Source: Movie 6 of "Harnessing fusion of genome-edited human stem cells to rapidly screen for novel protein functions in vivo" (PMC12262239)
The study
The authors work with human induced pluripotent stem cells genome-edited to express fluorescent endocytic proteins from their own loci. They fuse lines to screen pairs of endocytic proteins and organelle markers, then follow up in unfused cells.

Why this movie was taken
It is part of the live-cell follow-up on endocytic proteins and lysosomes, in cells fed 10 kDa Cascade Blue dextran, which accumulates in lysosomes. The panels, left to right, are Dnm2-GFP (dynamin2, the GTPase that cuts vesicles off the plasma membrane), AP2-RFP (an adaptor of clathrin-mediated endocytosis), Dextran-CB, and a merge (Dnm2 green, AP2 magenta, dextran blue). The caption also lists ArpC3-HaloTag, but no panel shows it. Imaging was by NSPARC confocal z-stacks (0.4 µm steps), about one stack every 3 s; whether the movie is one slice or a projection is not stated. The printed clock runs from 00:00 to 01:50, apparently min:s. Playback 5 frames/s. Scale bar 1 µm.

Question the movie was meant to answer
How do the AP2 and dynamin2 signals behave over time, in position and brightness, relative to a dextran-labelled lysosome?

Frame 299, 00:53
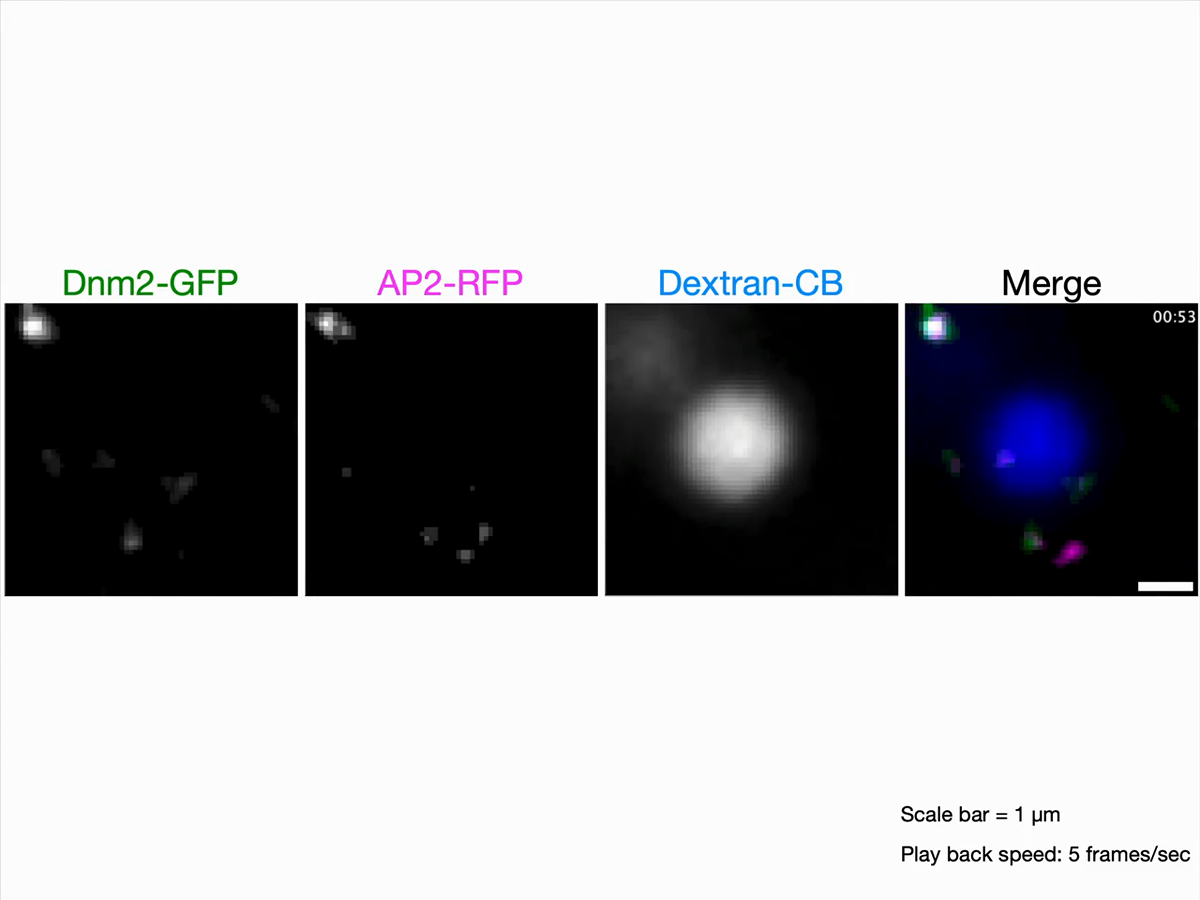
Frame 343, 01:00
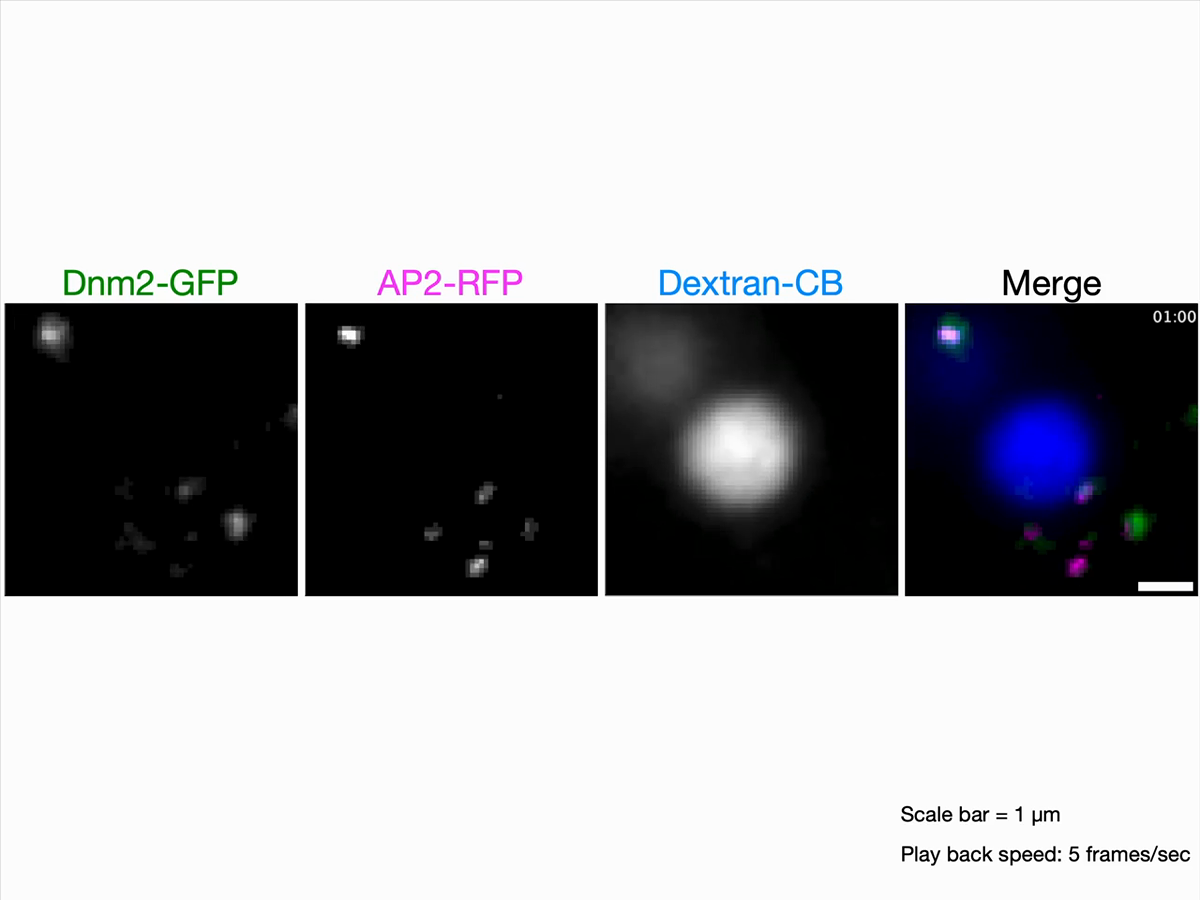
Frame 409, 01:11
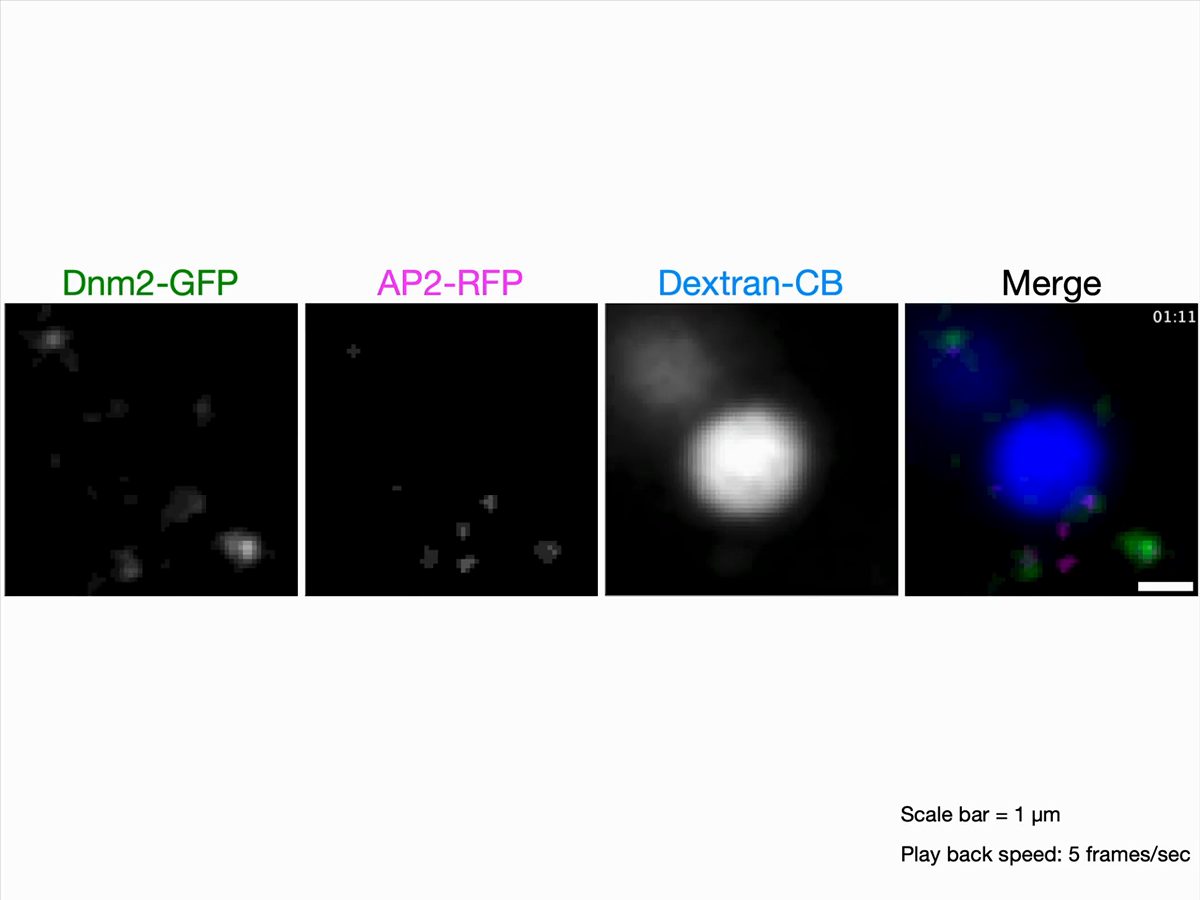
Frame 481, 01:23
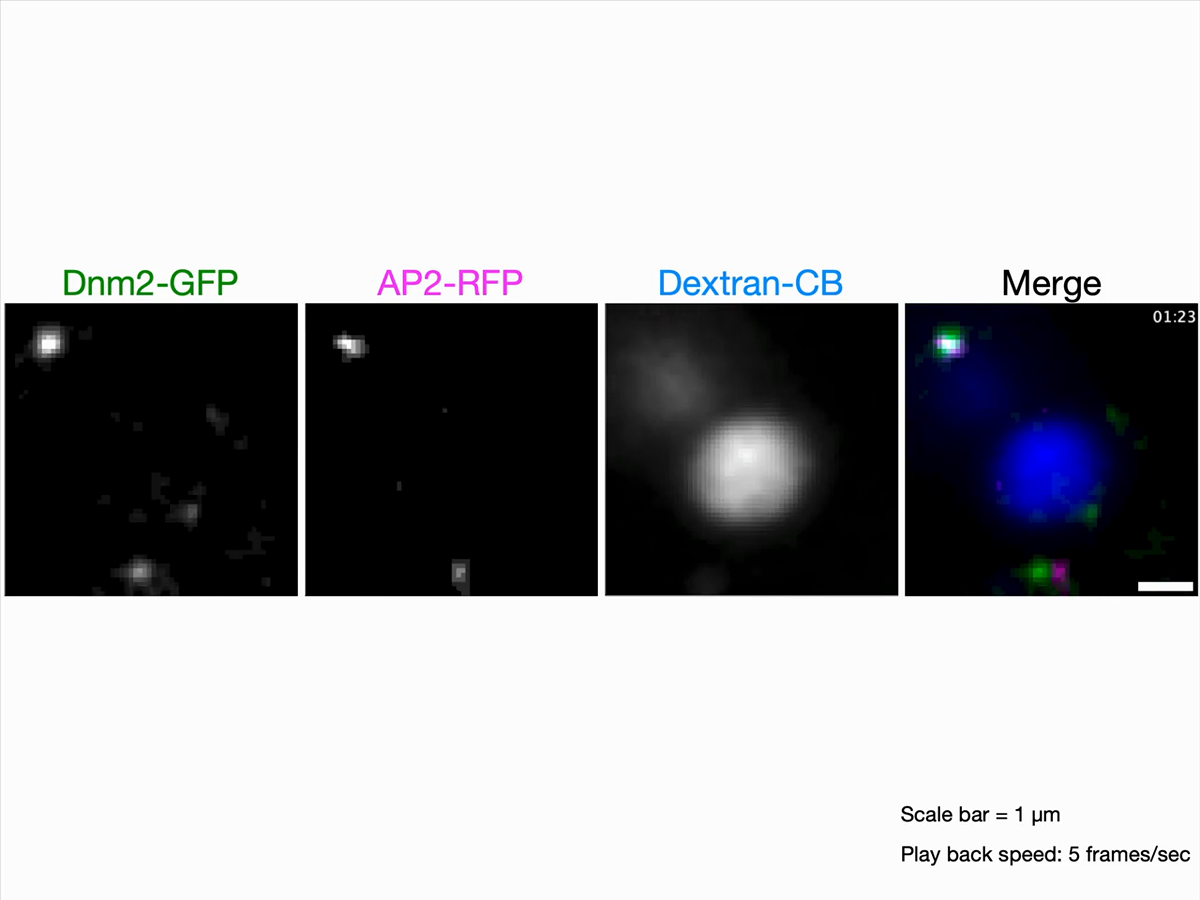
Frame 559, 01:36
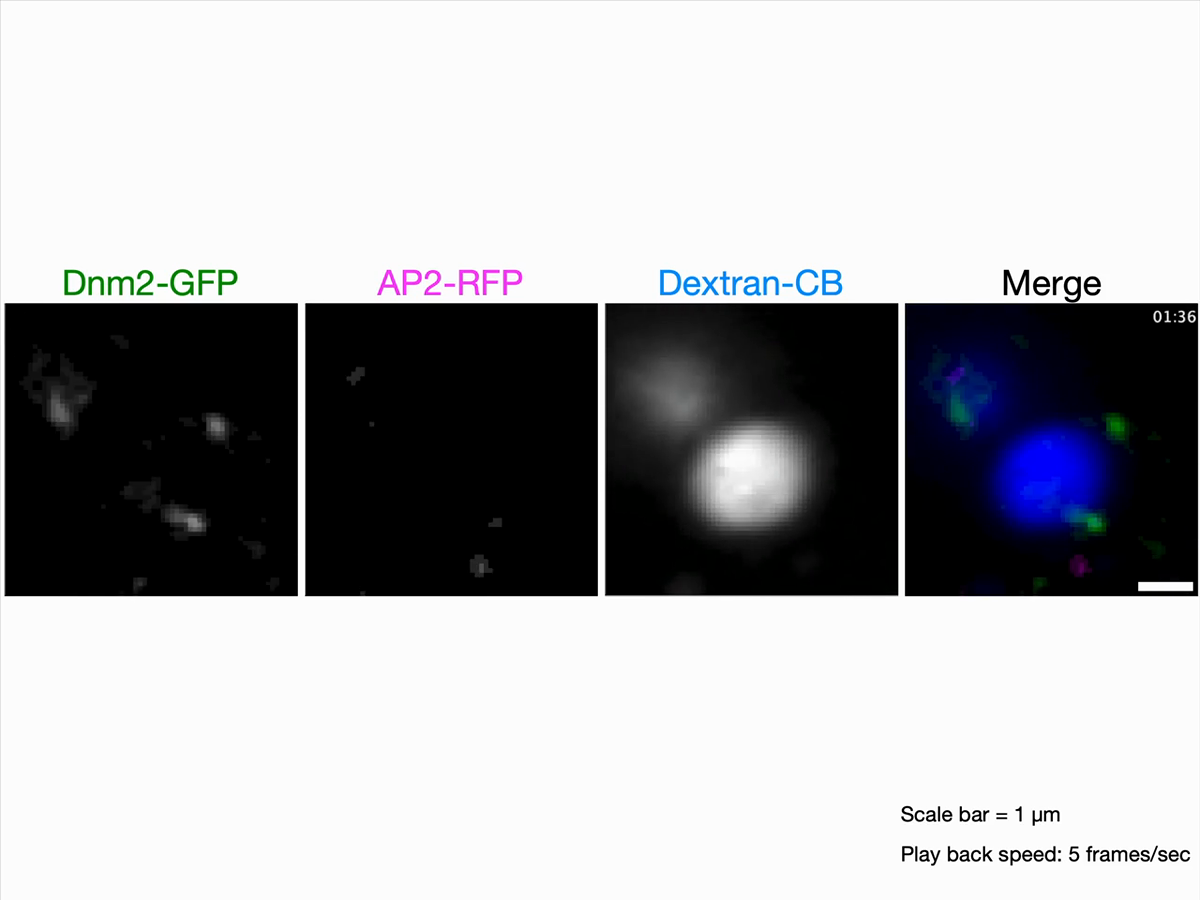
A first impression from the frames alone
Dynamin2 resides at one point on the lysosome while AP2 joins and leaves. Seen: after brief touches at about 00:27 and 00:34-00:41, dynamin2 stays at one margin point from about 00:45 to the end. It keeps its position relative to the lysosome as the lysosome drifts. AP2 repeatedly rejoins and disappears, with no fixed order. Known: at a plasma-membrane pit AP2 normally comes first and dynamin2 peaks briefly before scission. Inference: the reversed persistence does not fit one ordinary pit. It could be a docked vesicle, a lysosomal subdomain with adaptor cycling, or an actin-dynamin2 patch. Shared drift and a plasma-membrane site above or below the lysosome remain possible, and AP2 may simply fall below detection.

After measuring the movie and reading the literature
Dynamin2 stays at one lysosome-edge spot
In one movie, dynamin2 appears part-way through at one point beside a lysosome's edge and stays for the remaining 66 images with weaker, flickering AP2, so an event the paper describes as AP2 followed by a dynamin2 'burst' looks, at full length, like a long-lived patch whose attachment to the lysosome is unproven.

In ordinary clathrin-mediated endocytosis AP2 comes first and dynamin2 is late and brief. The paper presents Movie 6 as such a sequence on a lysosome. I asked whether dynamin2 stays at one point while AP2 comes and goes. Everything below concerns one site on one lysosome.

First, what counts against the reading. Attachment to the lysosome is not shown. The whole field drifts together, and my first jitter test was biased by its own window and is withdrawn. Done properly, the margin spot shares the lysosome's vertical jitter (0.51), but so do spots away from it, one more strongly (0.71). A lower spot off the rim is also 86% persistent, and dynamin2 elsewhere in the lower field rises around the same time, so a focus change is possible.

What is seen: after the four unsynchronised panels are matched by content into 111 images, dynamin2 is at one rim point in 66 of 66 images from clock ~00:45 to the end, against 0-16% at non-adjacent points of the same ring. It keeps the smallest position spread of six tracked spots.

AP2 joining and leaving is not resolved. AP2 is present in 85-92% of images at low thresholds, and gaps last one or two images. A weak lag-1 autocorrelation (p=0.02) is the only sign of real turnover. Before onset, order is even: dynamin2 alone in five images, AP2 alone in five, both in two.

The useful part concerns the source. Fig 5D shows this event; by eye its panels are consecutive images 39-48. That window ends four images after dynamin2 onset. At full length no burst ends, and the event resembles the paper's long-lived class except that it begins mid-movie. The figure says 3 s per panel, the clock ~1 s, so residence is ~66 or ~200 s. Fig S4 shows only static images.

Movie 8 has a long-lived rim site dominated by AP2, not dynamin2; Movie 7 has none. Long-lived sites: 1 of 2 other movies; dynamin2 dominance: 0 of 2.

Best explanation, about 45%: a docked coated vesicle or stable coat patch at the rim, AP2 near the detection limit. A site sharing field motion (25%) or a focus change (18%) remains open. Cause and mechanism are untested. Papers opened treat autolysosome actin and brief dynamin bursts at the cell surface. This is a new case of a known kind, useful mainly as a caution about one classified example.

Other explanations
1) Long-lived site on the plasma membrane or another structure, overlapping the rim and sharing field motion, ~25%. For: common drift and y-jitter, other persistent spots. Against: smallest spread; x residual strongest for this spot, weakly.
2) Focus change revealing a pre-existing spot, ~18%. For: lower-field Dnm2 outside the spot rises about four-fold around the same time and AP2 falls. Against: lysosome radius and blue mean steady; earlier visits.
3) Dynamin2 subdomain with real adaptor turnover (first reader's stronger reading), ~8%. For: AP2 lag-1 autocorrelation p=0.02, higher AP2 variability. Against: gaps of 1-2 images, no channel relation, 0 of 2 other movies Dnm2-dominant.
4) One canonical pit with AP2 first and a dynamin2 burst (the paper's reading), ~4%. Against: Dnm2 lasts 66 of 66 images; pre-onset order is 5 Dnm2-only v 5 AP2-only.
5) Blue-to-green bleed-through: rejected for this spot; the late haze lies over the lysosome, the spot is compact and on the rim.

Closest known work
PMC12262239 (opened; source) is nearest: same site and proteins, with formation, visitor and long-lived classes. Left as new: this 'formation' example outlasts its montage and does not end in a burst. Journal version PMC12586886: tried, not in the open collection.
PMC6697732 (opened): WHAMM-driven branched actin and clathrin in autolysosome reformation; passages read give no dynamin2/AP2 time course at one point.
PMC2409078 (opened): dynamin at plasma-membrane clathrin sites in PC12 cells, burst ~2 s; different membrane and duration.
PMC5927470 (abstract only): actin patches on a pathogen vacuole; analogy.
PMC8186482 (abstract only): tethered LAMP-carrier vesicles; analogy for docking.
Schulze 2013, Rong 2012, Du 2016, Dai 2019 are cited by the source; not read.

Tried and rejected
Call-18 jitter correlation: withdrawn, biased by its moving window (null 0.72/0.59). Panel desynchronisation: real, corrected. Interleaved z-slices: no period-3 structure. Repeated images: recording duplicates only. Lagged Dnm2-AP2 coupling: highest rho 0.48 at lag 7 of 17 lags, uncorrected, not used. AP2 bleaching at the spot: local AP2 does not decline. Movie 7 ring results in checks: discarded, tracking lost.

